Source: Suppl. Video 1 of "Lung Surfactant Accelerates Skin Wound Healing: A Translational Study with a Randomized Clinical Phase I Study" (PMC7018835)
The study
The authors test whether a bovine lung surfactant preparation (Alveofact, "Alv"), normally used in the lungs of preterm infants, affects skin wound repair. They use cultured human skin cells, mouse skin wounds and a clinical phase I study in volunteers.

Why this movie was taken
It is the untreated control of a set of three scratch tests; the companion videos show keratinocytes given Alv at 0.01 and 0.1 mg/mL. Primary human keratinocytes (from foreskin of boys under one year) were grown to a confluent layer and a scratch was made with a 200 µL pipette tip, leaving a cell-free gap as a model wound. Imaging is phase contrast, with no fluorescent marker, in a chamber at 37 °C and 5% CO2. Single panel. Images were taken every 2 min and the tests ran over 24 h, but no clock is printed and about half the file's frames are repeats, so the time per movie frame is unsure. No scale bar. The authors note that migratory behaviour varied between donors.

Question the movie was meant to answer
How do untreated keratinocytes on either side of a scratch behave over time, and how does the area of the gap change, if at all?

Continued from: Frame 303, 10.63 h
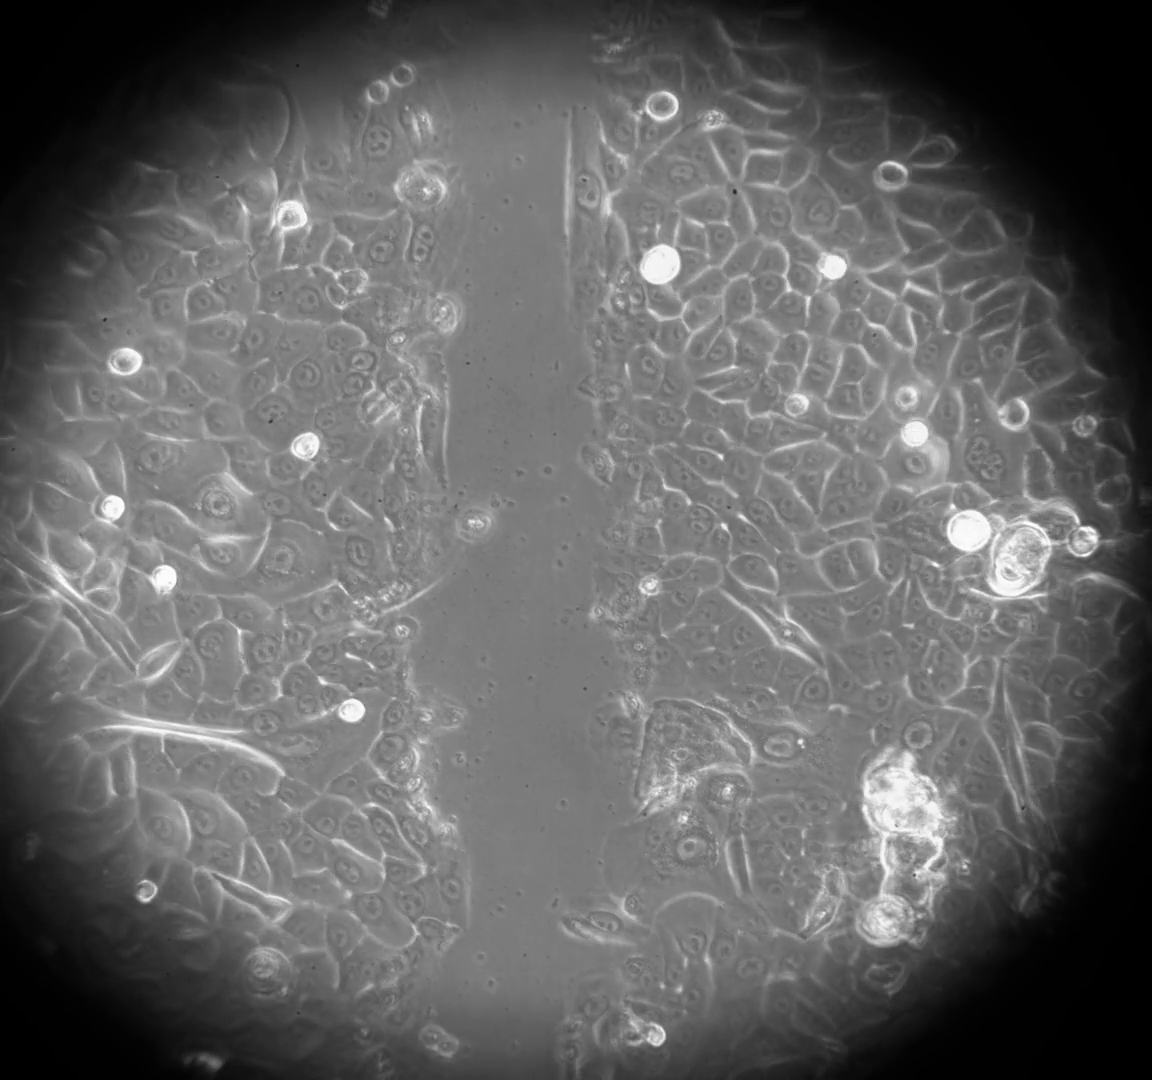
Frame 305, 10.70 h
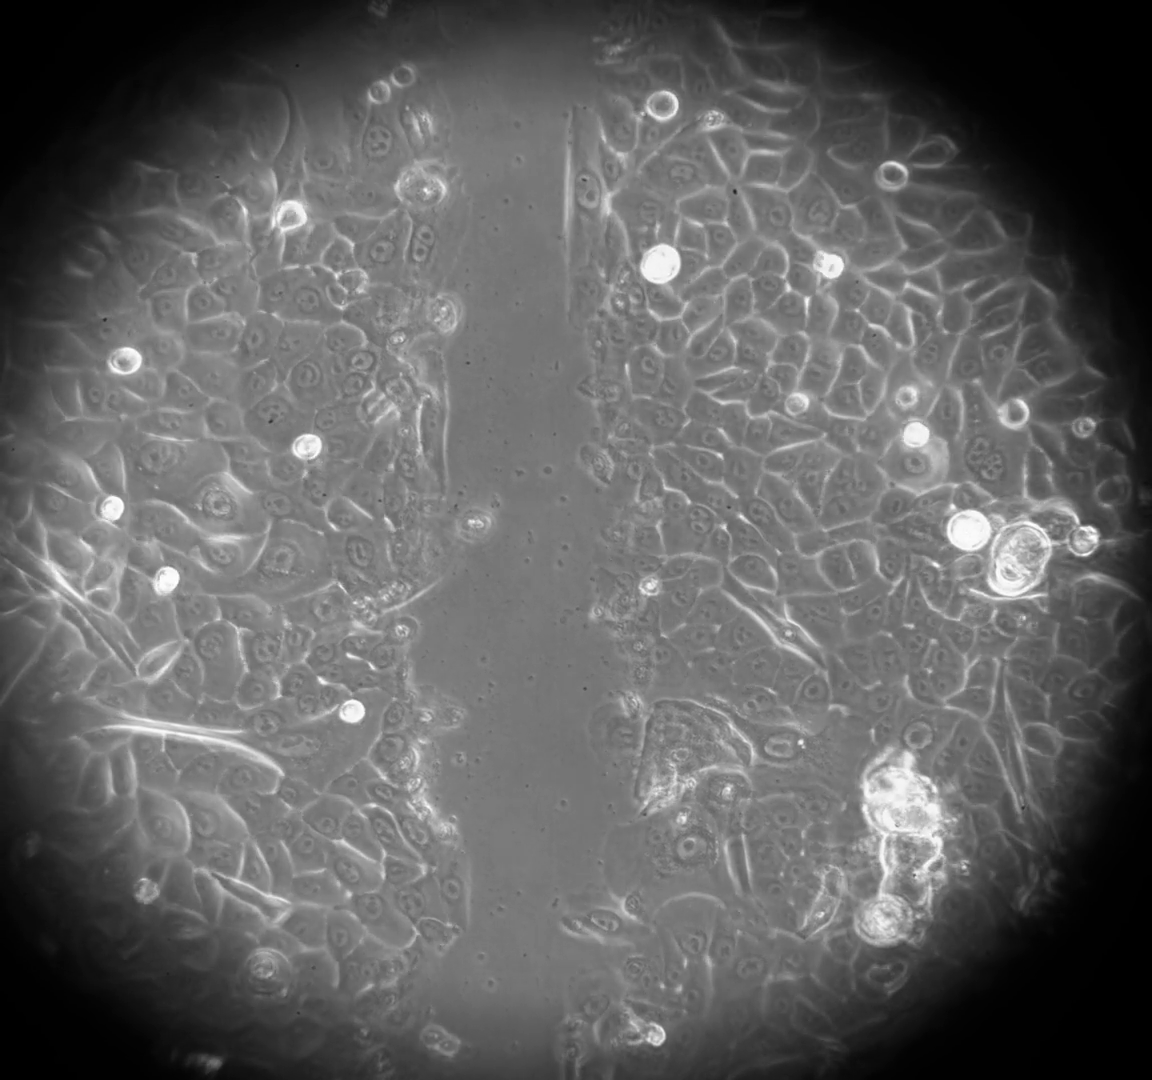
Over these few minutes the sheet holds its position: both margins, the straight lamellar edge and the isolated gap cell stay put, so the wound is not measurably smaller. This fits slow, uneven migration, but the interval is too short to show a lasting stall.

The visible activity is in the rounded cells. Behind one margin, the bright doublet that slid in and settled by about 9 h changes from a compact sphere with a small side bulge to a more uneven, lobed outline. Because it arrived as a two-part, loosely attached body, the lobes may simply be its two parts settling; blebbing driven by contracting cortical actomyosin, or a tilted division, would look similar. Behind the other margin, a small bright cell becomes smoother and more oval, while another loses its bright rim, perhaps by flattening or a slight focus change.

The smooth ring-like cells remain round and uncleaved, so their mitotic status is still unresolved. The surrounding mosaic keeps its contacts, so any cell damage is local.

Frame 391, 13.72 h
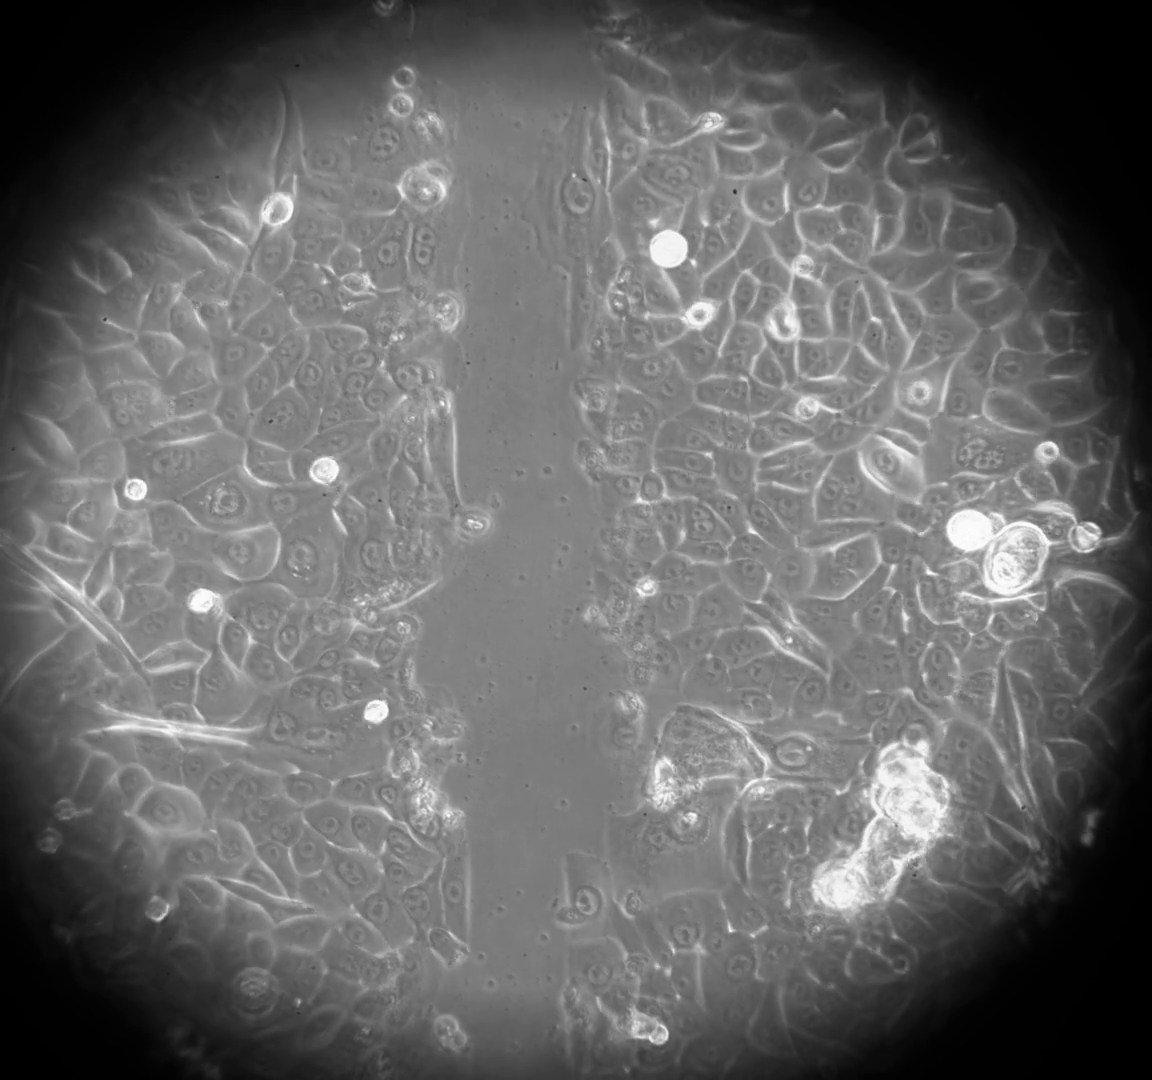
The sheet's collective advance is fading while local protrusion and division continue. Behind the margin whose followers had moved fastest, nuclei still shift toward the gap, but at only about a third of their pace up to 10.6 h, while the isolated gap cell stays fixed. Followers are probably packing against compact border cells that do not move, or losing pull from the front.

Protrusion resumes locally. Near the narrowed end, the taut straight edge gives way to a faint, uneven lamella farther into the gap, probably through renewed actin-driven extension. Mid-margin, a thin lamella widens to reach the isolated cell; near the other end, an elongated cell re-spreads broadly. Overall narrowing is small.

Several ring-like cells become two-lobed by 11.19–11.72 h and then flatten, supporting mitosis; more cells round up later. The cell that had become compact and very bright by 10.63 h re-spreads by 13.7 h without visible cleavage, so it was neither lost nor clearly dividing. The loose, lobed body dims and flattens by about 12.4 h but leaves a small bright remnant, so probably only part of it attached. The ragged clump condenses, consistent with degeneration or contraction.

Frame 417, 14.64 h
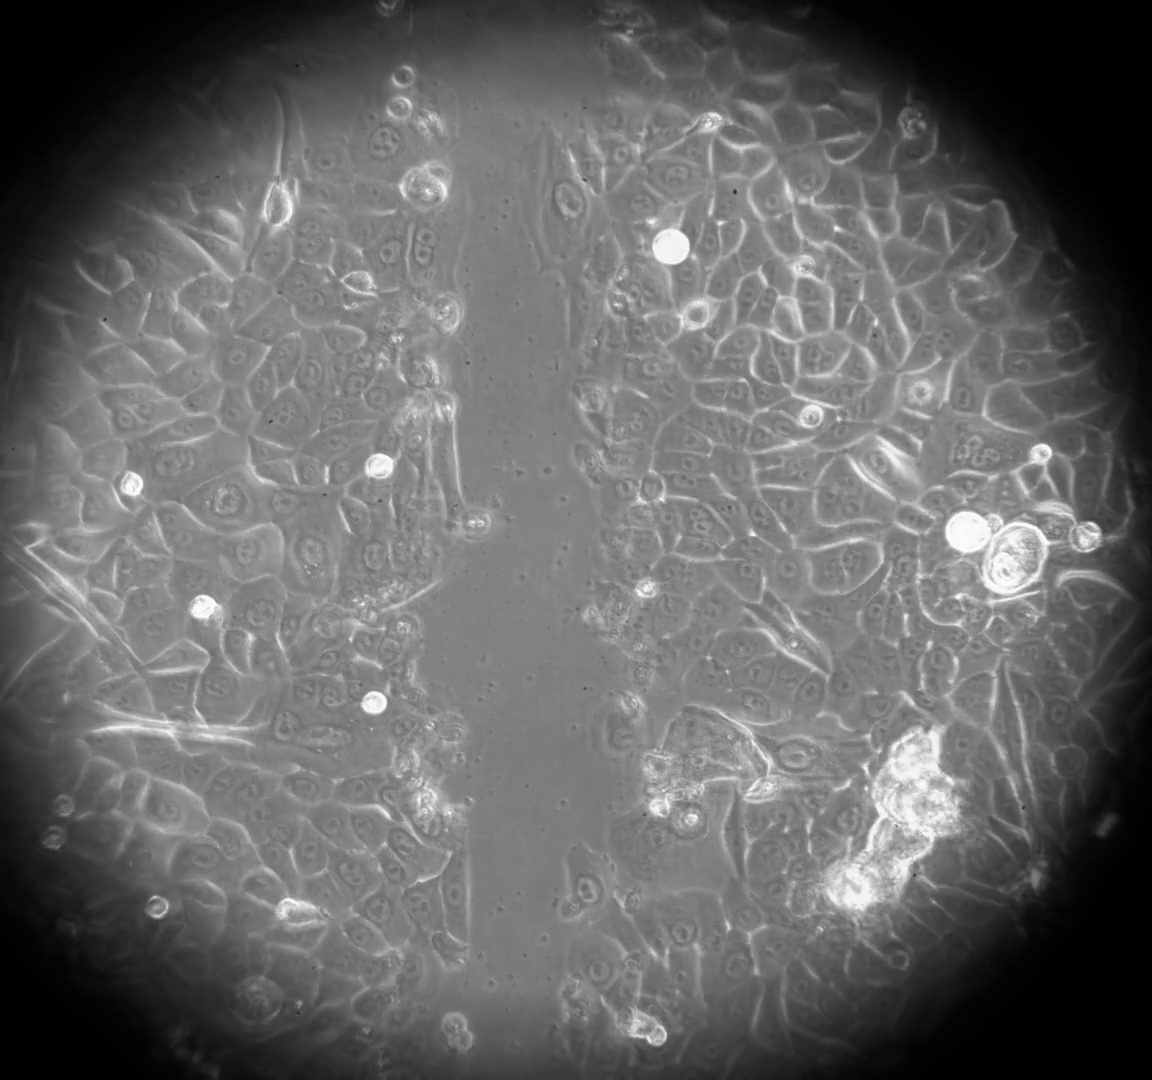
One border cell has moved from protrusion to translocation, but the margin still does not advance together. Near the narrowed end, its nucleus shifts toward the gap behind a more distinct lamella, probably because actomyosin draws the body over integrin adhesions made earlier. Near the opposite end, a border cell loses its broad, squared lamella and becomes narrower, so protrusions can also fail. The compact middle cells barely move, leaving the gap little changed.

One bright sphere slides toward the wound, mostly by 13.87 h, far outpacing the nuclei beneath it, while other spheres shift in different directions. It is therefore loosely attached, and such spheres do not report sheet movement.

Shape cycling continues behind the edges: an elongated cell abruptly contracts into a bright body by about 14.3 h, possibly entering mitosis or detaching. Across the gap, a ring-like cell flattens into the mosaic, perhaps as two daughters, but cleavage is unclear.

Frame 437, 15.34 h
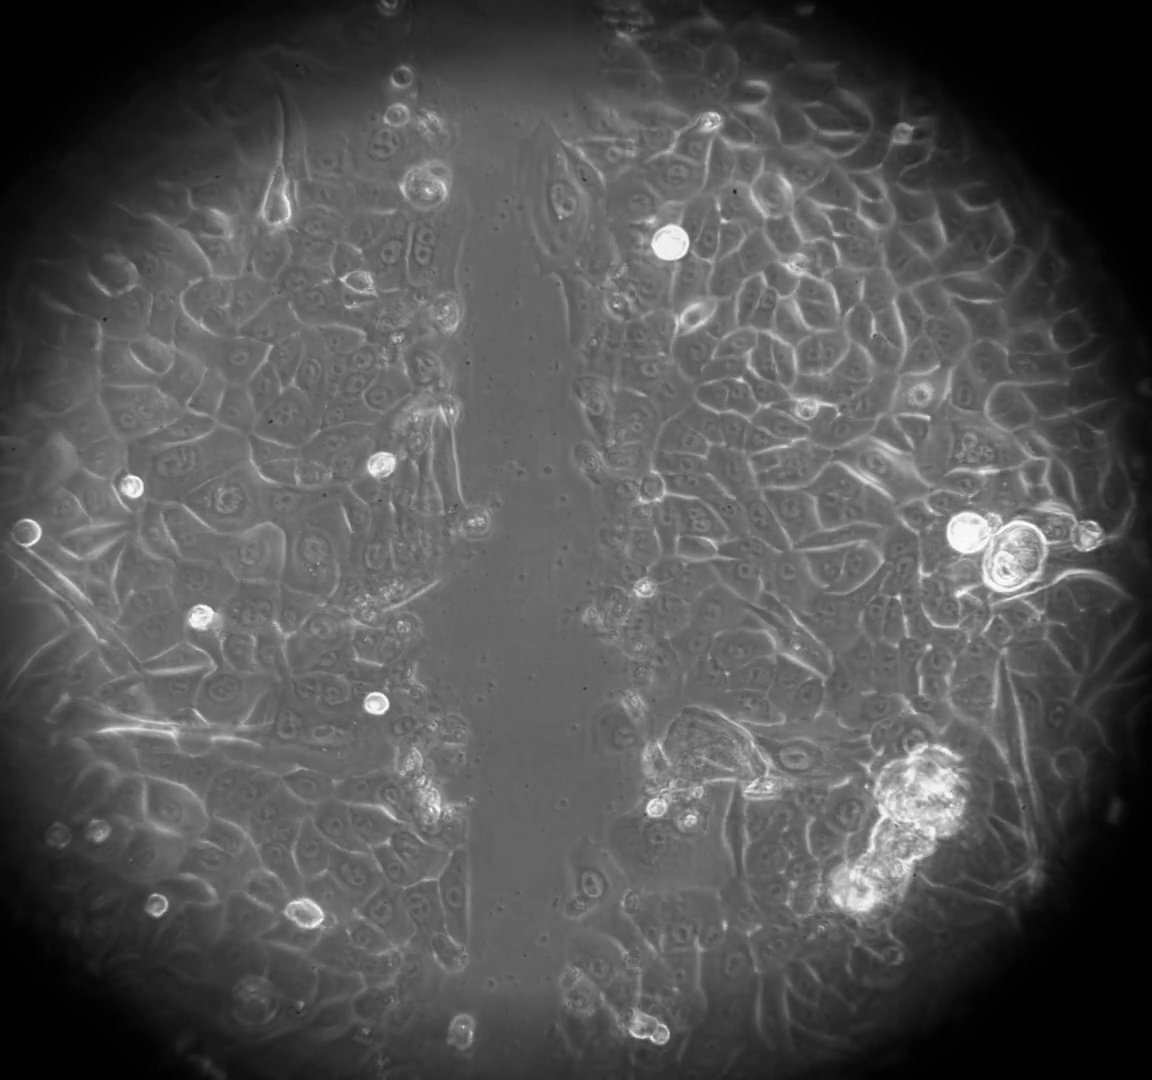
The sheet keeps changing cell by cell, while collective closure remains negligible. Near the narrowed end, the migrating border cell's nucleus shifts slightly farther toward the gap and its lamella becomes better defined, probably because actomyosin is still drawing the body over new adhesions. The compact middle cells and the opposite margin stay put, so one leading cell is not towing its neighbours.

The piled-up clump progressively pulls in its ragged upper end, which becomes a rounded lobe. This suggests surviving cortical contraction and cell-cell adhesion, so degeneration alone explains it less well, although loss of a substrate anchor could also let it recoil.

Behind the margins, a ring-like cell elongates by 14.74 h without visible cleavage, probably re-spreading. Across the gap, an angular bright cell becomes a smooth oval in the last step, perhaps entering mitosis or letting go of its neighbours. The field darkens in that step, but cell outlines run on without a jump, so the change in shape is probably real.

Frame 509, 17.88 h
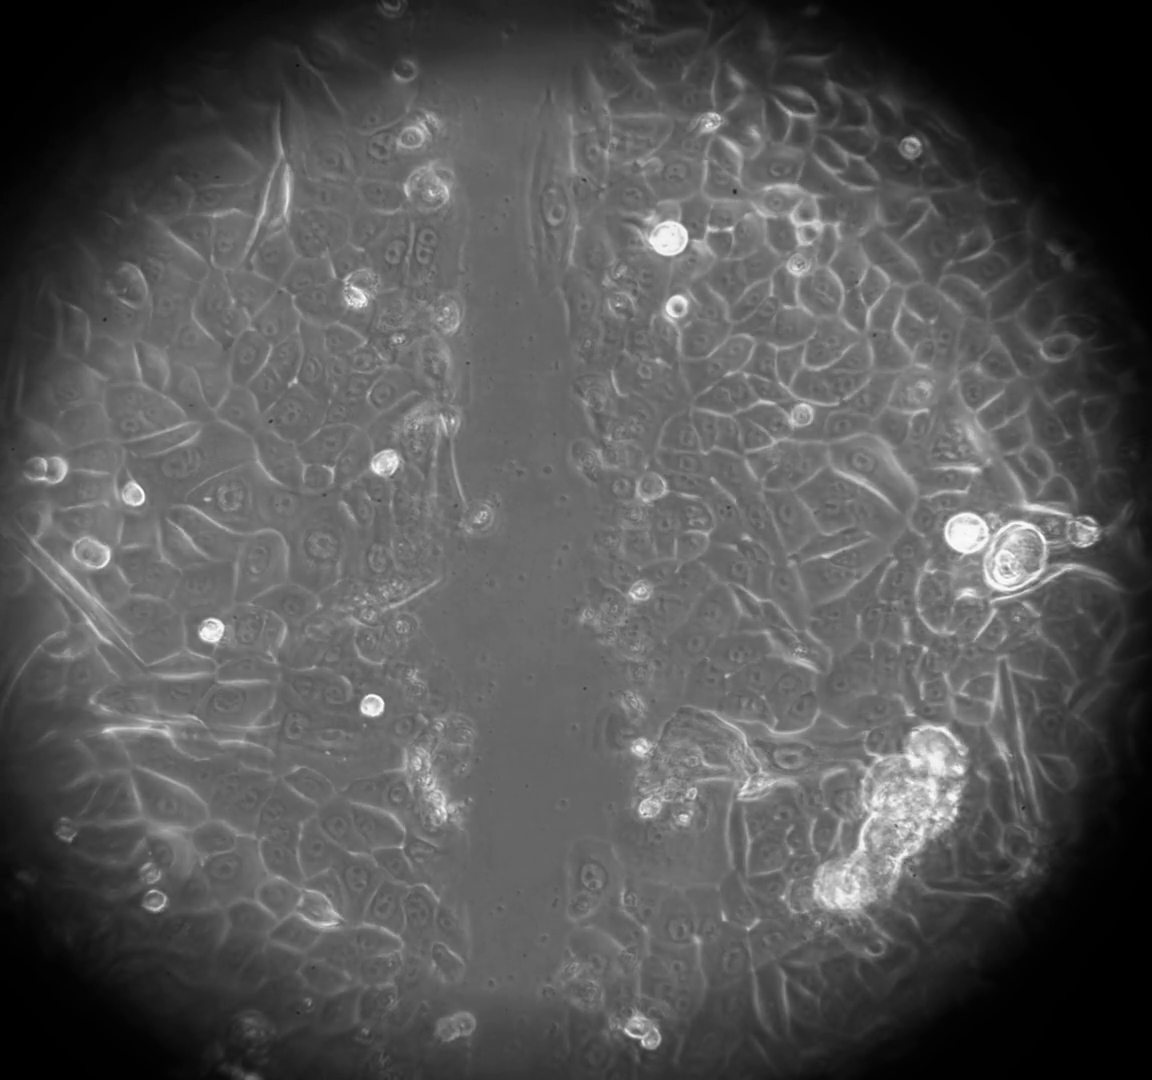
Untreated keratinocytes are still renewing and reshaping the sheet more than closing the wound. Near the narrowed end, the migrating border cell stretches along the margin: its broad, pointed lamella becomes a long strip while its nucleus shifts only slightly toward the gap. Its actin and adhesions have probably realigned with edge tension, so it lines the wound rather than leading across it. Near the other end, a straight border lamella across the gap is lost. The compact middle cells barely move, and the gap stays almost the same width.

Behind both margins, smooth round cells become two-lobed by 17.88 h, supporting continued division. The oval cell left unresolved at 15.34 h flattens back into the sheet, which argues against detachment. Another rounds up but does not cleave, while an angular cell becomes bright and lobed, either from stress or division.

The clump's upper end pushes out again as a smooth lobe by 17.03 h, so its earlier withdrawal was reversible, probably reflecting living, contractile cells rather than simple degeneration.

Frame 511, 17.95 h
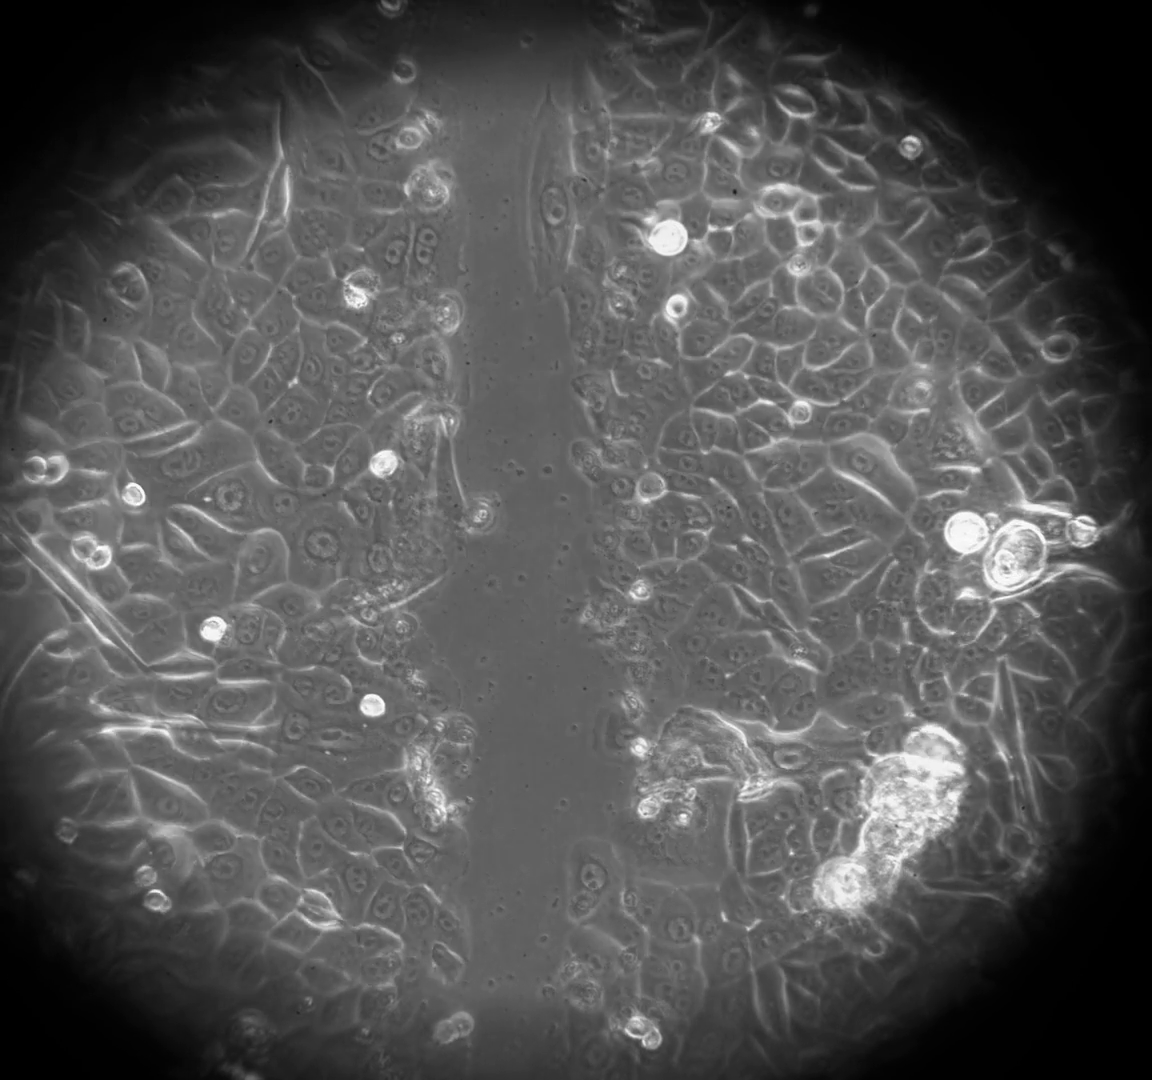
The sheet is still producing cells, but they are not being turned into wound closure. Far behind one margin, a smooth oval keratinocyte resolves into two rounded, closely apposed lobes, as expected when an actomyosin ring divides a mitotic cell. The neighbouring two-lobed pair stays rounded, so its probable daughters have not yet rebuilt enough adhesion to flatten.

The piled-up clump also reshapes: its upper lobe is now set off from the main mass by a sharp, bright boundary, and its lower end looks rounder. Surface contraction with cell-cell adhesion could pull the mass into compact lobes, although swelling is also possible. Cell outlines sharpen across the field at once, so a focus change may exaggerate this, although cell positions run on without a jump.

The cell lining the narrowed end keeps its nucleus and long edge in place, and the isolated gap cell and compact border cells also hold, leaving the gap essentially unchanged.

